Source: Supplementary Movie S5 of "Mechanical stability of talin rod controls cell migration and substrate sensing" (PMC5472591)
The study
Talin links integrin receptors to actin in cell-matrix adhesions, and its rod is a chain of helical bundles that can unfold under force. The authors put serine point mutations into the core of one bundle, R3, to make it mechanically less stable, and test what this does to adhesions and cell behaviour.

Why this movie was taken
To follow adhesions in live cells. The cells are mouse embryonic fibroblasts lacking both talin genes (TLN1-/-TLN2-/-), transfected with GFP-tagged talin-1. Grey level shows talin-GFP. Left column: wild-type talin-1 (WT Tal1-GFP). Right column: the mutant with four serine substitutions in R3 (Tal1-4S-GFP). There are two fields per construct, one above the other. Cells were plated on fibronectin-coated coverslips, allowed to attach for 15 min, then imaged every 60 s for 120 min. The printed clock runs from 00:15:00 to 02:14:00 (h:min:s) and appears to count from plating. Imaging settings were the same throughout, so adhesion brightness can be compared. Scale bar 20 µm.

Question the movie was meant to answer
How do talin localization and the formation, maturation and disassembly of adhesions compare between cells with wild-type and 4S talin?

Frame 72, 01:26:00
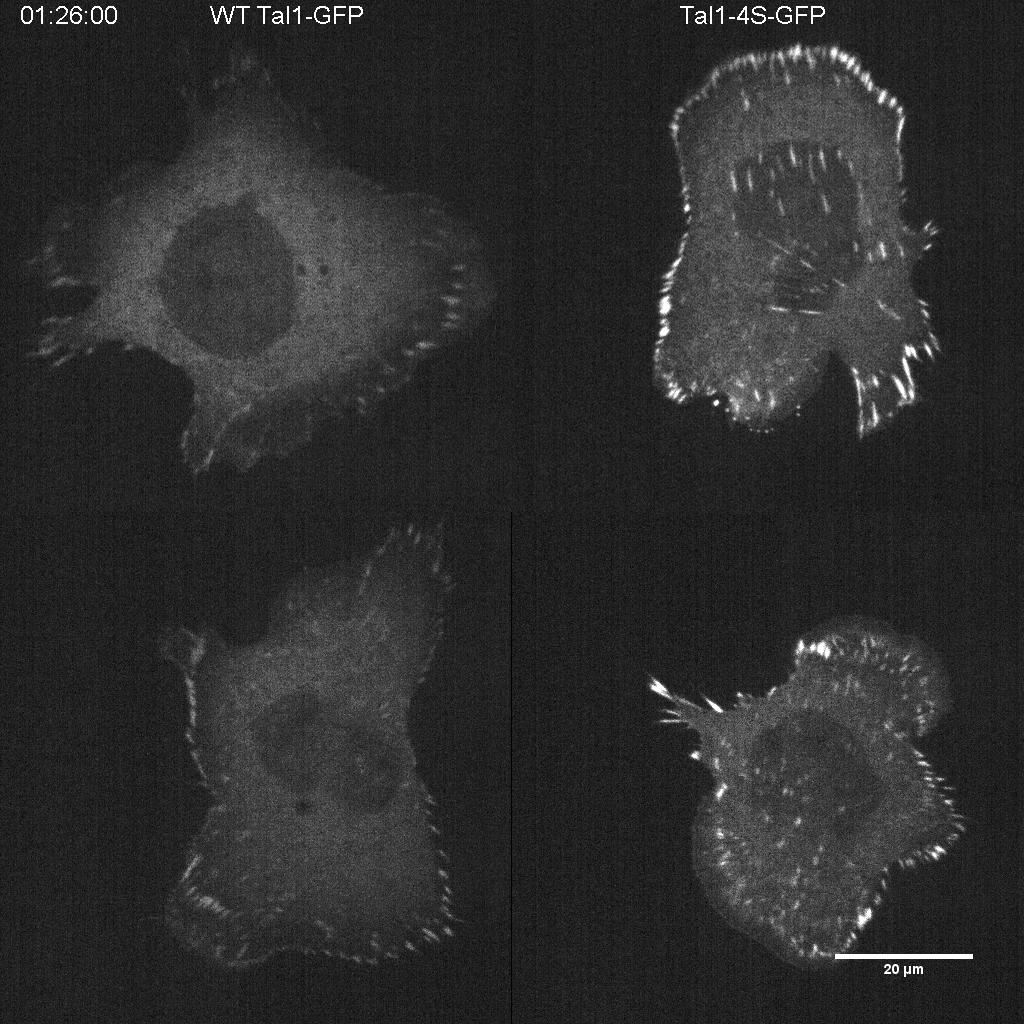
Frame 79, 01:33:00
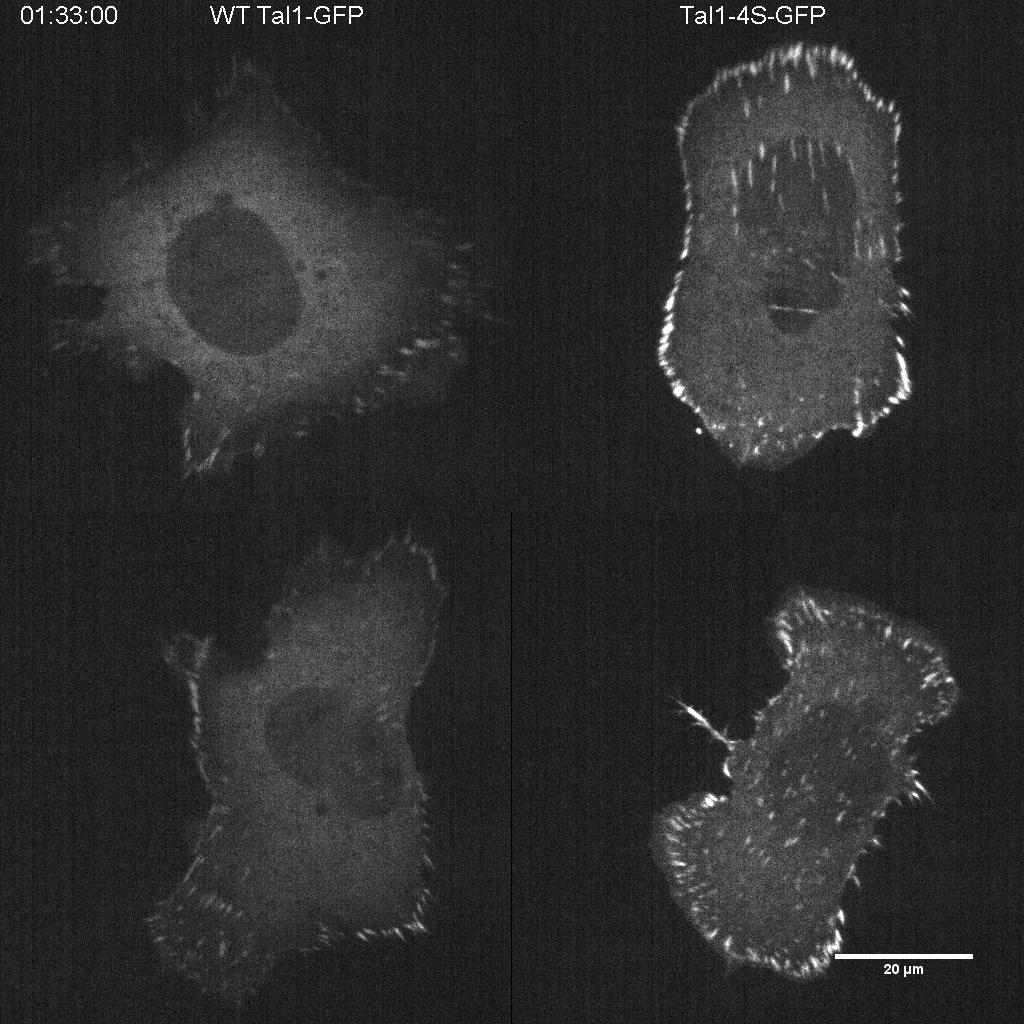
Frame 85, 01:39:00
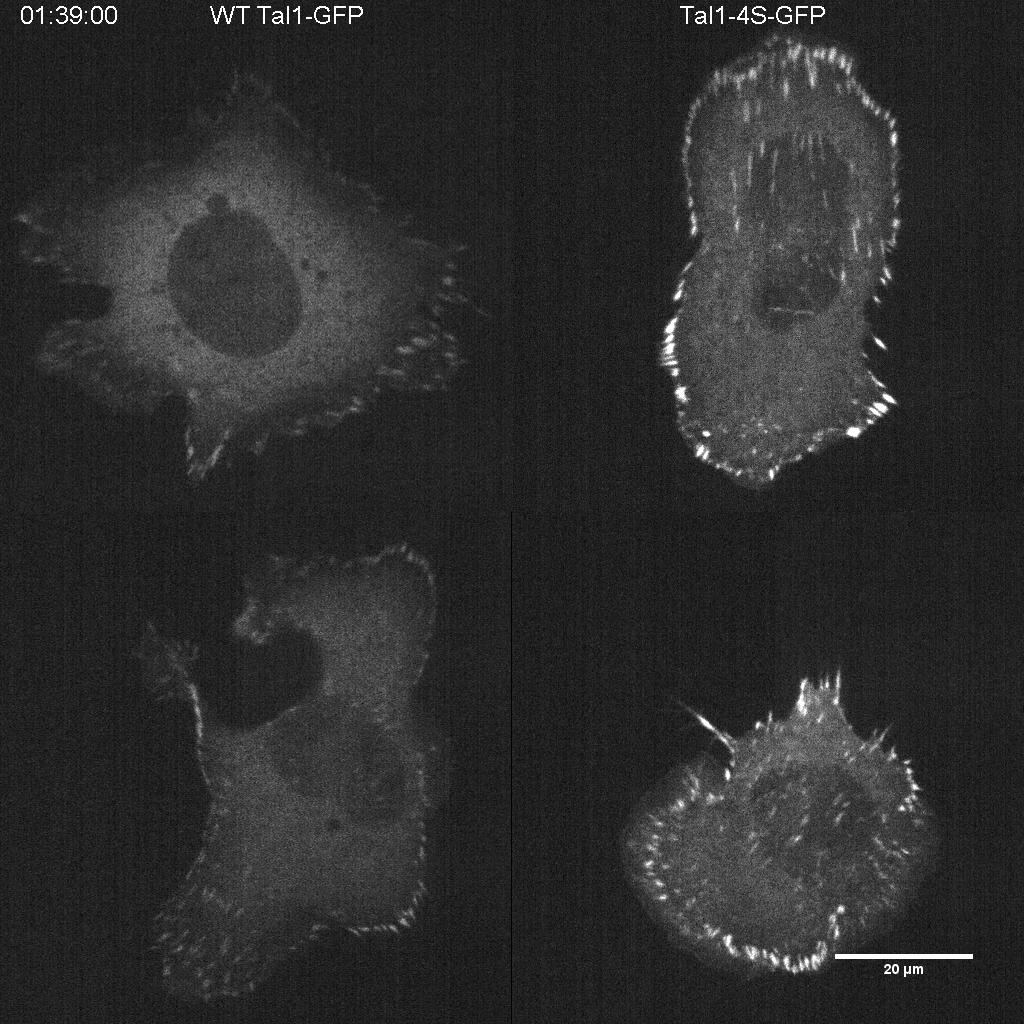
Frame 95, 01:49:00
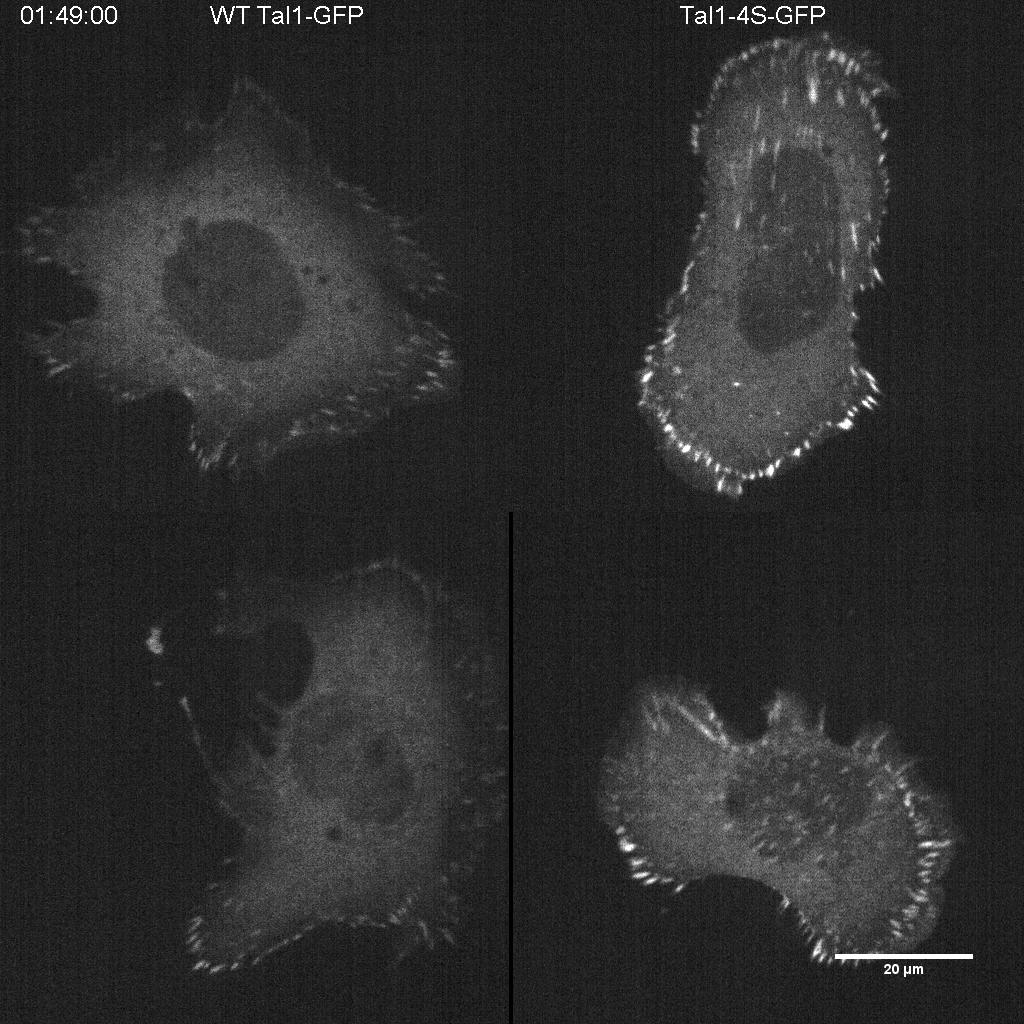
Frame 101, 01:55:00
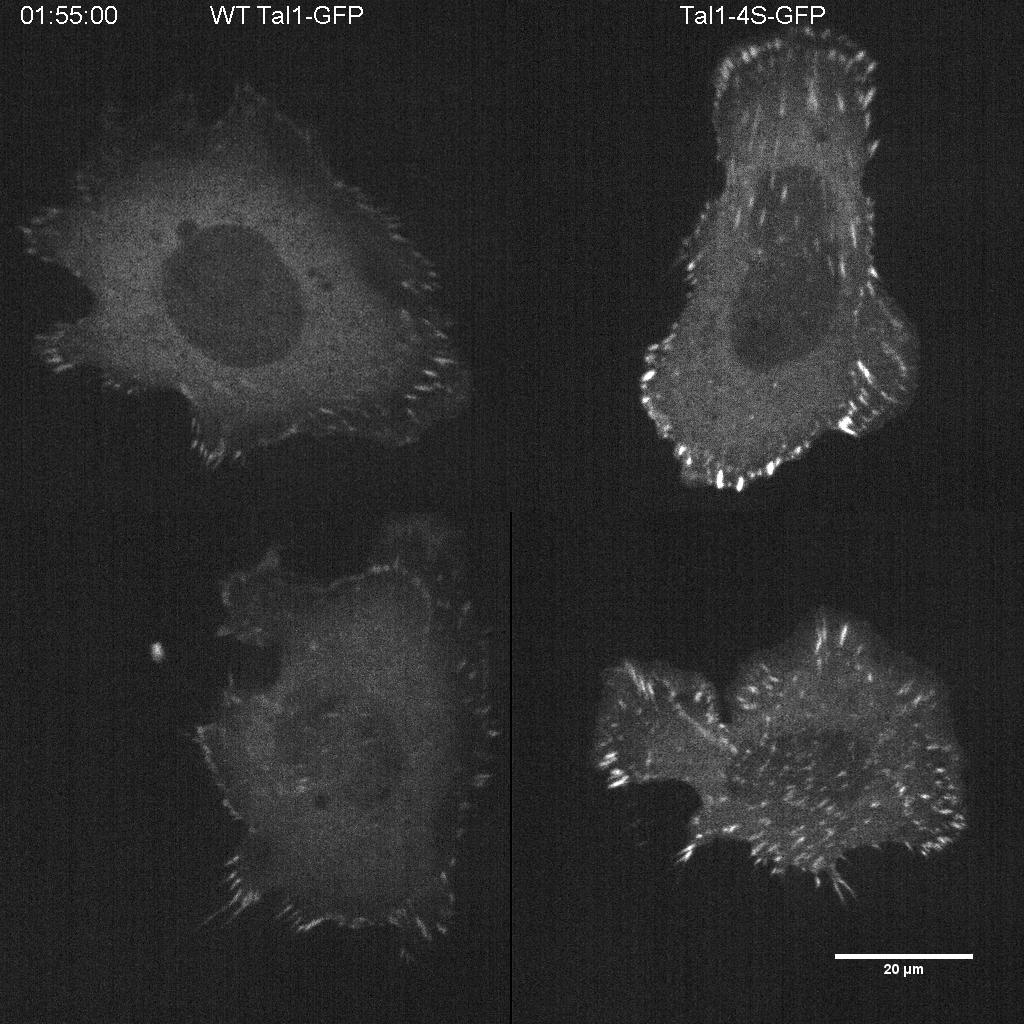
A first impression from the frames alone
The nuclear shadow looks two-lobed while the last transverse talin-4S streaks cross its smaller lobe, and becomes one long shape as they vanish. Seen: from about 1:29 to 1:46 the talin-poor nuclear area looks like a large disc plus a smaller disc toward the waist. The last streaks lying across the cell sit on or beside the smaller disc. By 1:49 those streaks are gone and the shadow is a single long ellipse along the cell axis. Inference: actin cables anchored at these central adhesions may indent or constrict the nucleus, and losing them lets it elongate. If so, prolonged central talin-4S adhesion would shape the nucleus as well as attachment. Alternatives are a second nucleus, a vacuole, or thick cytoplasm crossing the nucleus. The notes describe the streak turnover but not the nuclear shape.

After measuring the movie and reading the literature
Two-lobed nuclear shadow not tied to last adhesions
In one of four cells the dark nuclear area looks two-lobed for about 20 minutes while the last crossing adhesions fade and then smooths out, but its waist is deepest after most of those adhesions have gone and lies about 11 µm from the last one, so the movie does not show them squeezing the nucleus.

The tests that would settle the cause (DNA or lamin label, actin marker, z-stack, cutting the bundles) cannot be run on this movie. One test of my own account came out against it: the puncta in the saddle do not travel with the nucleus.

Seen, in 1 of 4 cells: from about frame 73 to 94 the talin-poor nuclear area of the upper 4S cell has a large and a small lobe, while the last transverse talin streak crosses the small one; it becomes a single smooth shape by about frame 96. No drift or splice was found.

The proposed constriction does not fit. Total transverse streak length fell from 197 to 49 px between frames 70 and 84 while the waist narrowed from 0.99 to 0.20 of lobe width. At its deepest the waist lay about 11 µm from the last clear streak. Raw solidity does correlate with streak intensity (rho -0.43), but waist does not (0.05), frame-to-frame solidity changes do not (-0.07), and waist changes have the opposite sign. Length stayed 198-204 px over frames 84-98, so the nucleus filled in its waist and hardly lengthened.

What moves is the nuclear shadow: its lower edge passes the fixed streak, pauses, then both edges travel at about 0.5 µm/min. The pause hints at tethering, but the edge was fastest (3.3 px/min) when the streak was brightest, and speed does not correlate with streak contrast (rho -0.24, p 0.20). My preferred account is a folded or uneven nucleus moving over adhesions on the glass. Against it, waist and puncta keep nearly the same place on the glass while the nuclear midpoint moves. A fixed structure indenting the passing nucleus, possibly where oblique streaks lay earlier, therefore remains open. I lowered my confidence to about half.

Notched or two-part shadows also occur without transverse streaks in 2 of the other 3 cells: the lower WT cell (two discs, perhaps two nuclei) and the lower 4S cell while it rounds. Nothing here ties the shape to the mutant.

The passages and figures examined do not discuss nuclear shape. The nearest opened paper, PMC9120458, describes fibroblast nuclei moving past immobile ventral stress fibres; PMC13322966 links fibrillar adhesions to nuclear deformation. What is new is one undiagnosed example, so I score it low.

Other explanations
1. The last transverse streaks constrict the nucleus (first reader).
For: raw solidity versus streak intensity rho -0.43, p 0.016; the waist relaxes as the last streak fades.
Against: waist deepens as streaks go, and is 11 µm from the last; waist versus streaks rho 0.05, p 0.80; frame-to-frame solidity rho -0.07, p 0.71; waist changes have the opposite sign (+0.37, p 0.04). Series are autocorrelated. About 5%.
2. Another structure fixed to the glass near y 240-255 (remnants of earlier oblique adhesions, or unseen cables) indents the nucleus passing over it.
For: oblique streaks lay near there at f66-75; waist and puncta keep their place while the nucleus moves.
Against: no actin or z data; waist disappears while puncta remain. About 18%.
3. Adhesions tether the nucleus.
For: lower edge stalls, 0.25 px/min over f77-89, then 3.0 px/min over f90-100 as the last streak fades.
Against: it advanced 3.3 px/min over f70-77, when the streak was brightest; speed versus contrast rho -0.24, p 0.20; one event. About 7%.
4. Two nuclei touching and overlapping.
For: lobes nearly separate at f80-84.
Against: one smooth outline, nearly constant length later. About 13%.
5. Vacuole or purely optical effect.
For: one plane, negative contrast.
Against: small lobe joins the nucleus and is nuclear-dark (58-60; upper lobe 63-65; cytoplasm 80-85). About 7%.

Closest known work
Nearest: PMC9120458 (passages read). In migrating NIH3T3 fibroblasts the nucleus moves past immobile ventral stress fibres, which ER shields; failed shielding is proposed to cause a tug-of-war. Same: nucleus moving over fixed ventral structures. Different: no talin mutant, no two-lobed outline in the passages read.
PMC13322966 (passages read): fibrillar adhesions keep the nucleus deformed through vimentin-plectin for about 1 h. Same: long-lived central adhesions and nuclear shape. Different: flattening and YAP; no talin-4S in the passages read.
PMC7590159 (passages read): nuclear grooves with vimentin bundles in ordinary 3T3 fibroblasts. Different: fixed cells, long-axis grooves.
PMC9376816 (search abstract only): nuclei invaginate around slender obstacles.
Left as new: only one description of a two-lobed shadow over talin-4S adhesions, cause unknown.

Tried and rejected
Withdrawn: the claim from the kymograph that saddle puncta move with the nucleus; a tracker found net +2 px against +81 px. Otsu segmentation before f68 merges the nucleus with thin cell edges. One shape script gave no output, replaced by a check. Axis saddle index at f101 and after f112 samples wrong regions. The automatic WT disc finder picked background, replaced by hand-placed centres: ridge 60.6-65.4, discs 48-56 over f36-56, with 0-2 streak objects around them against 5-13 at that cell's edge. At the lower threshold 2-5 objects appear, and WT-GFP is dim, so faint WT streaks cannot be excluded. That WT cell may be binucleate, which would make it a poor comparison.

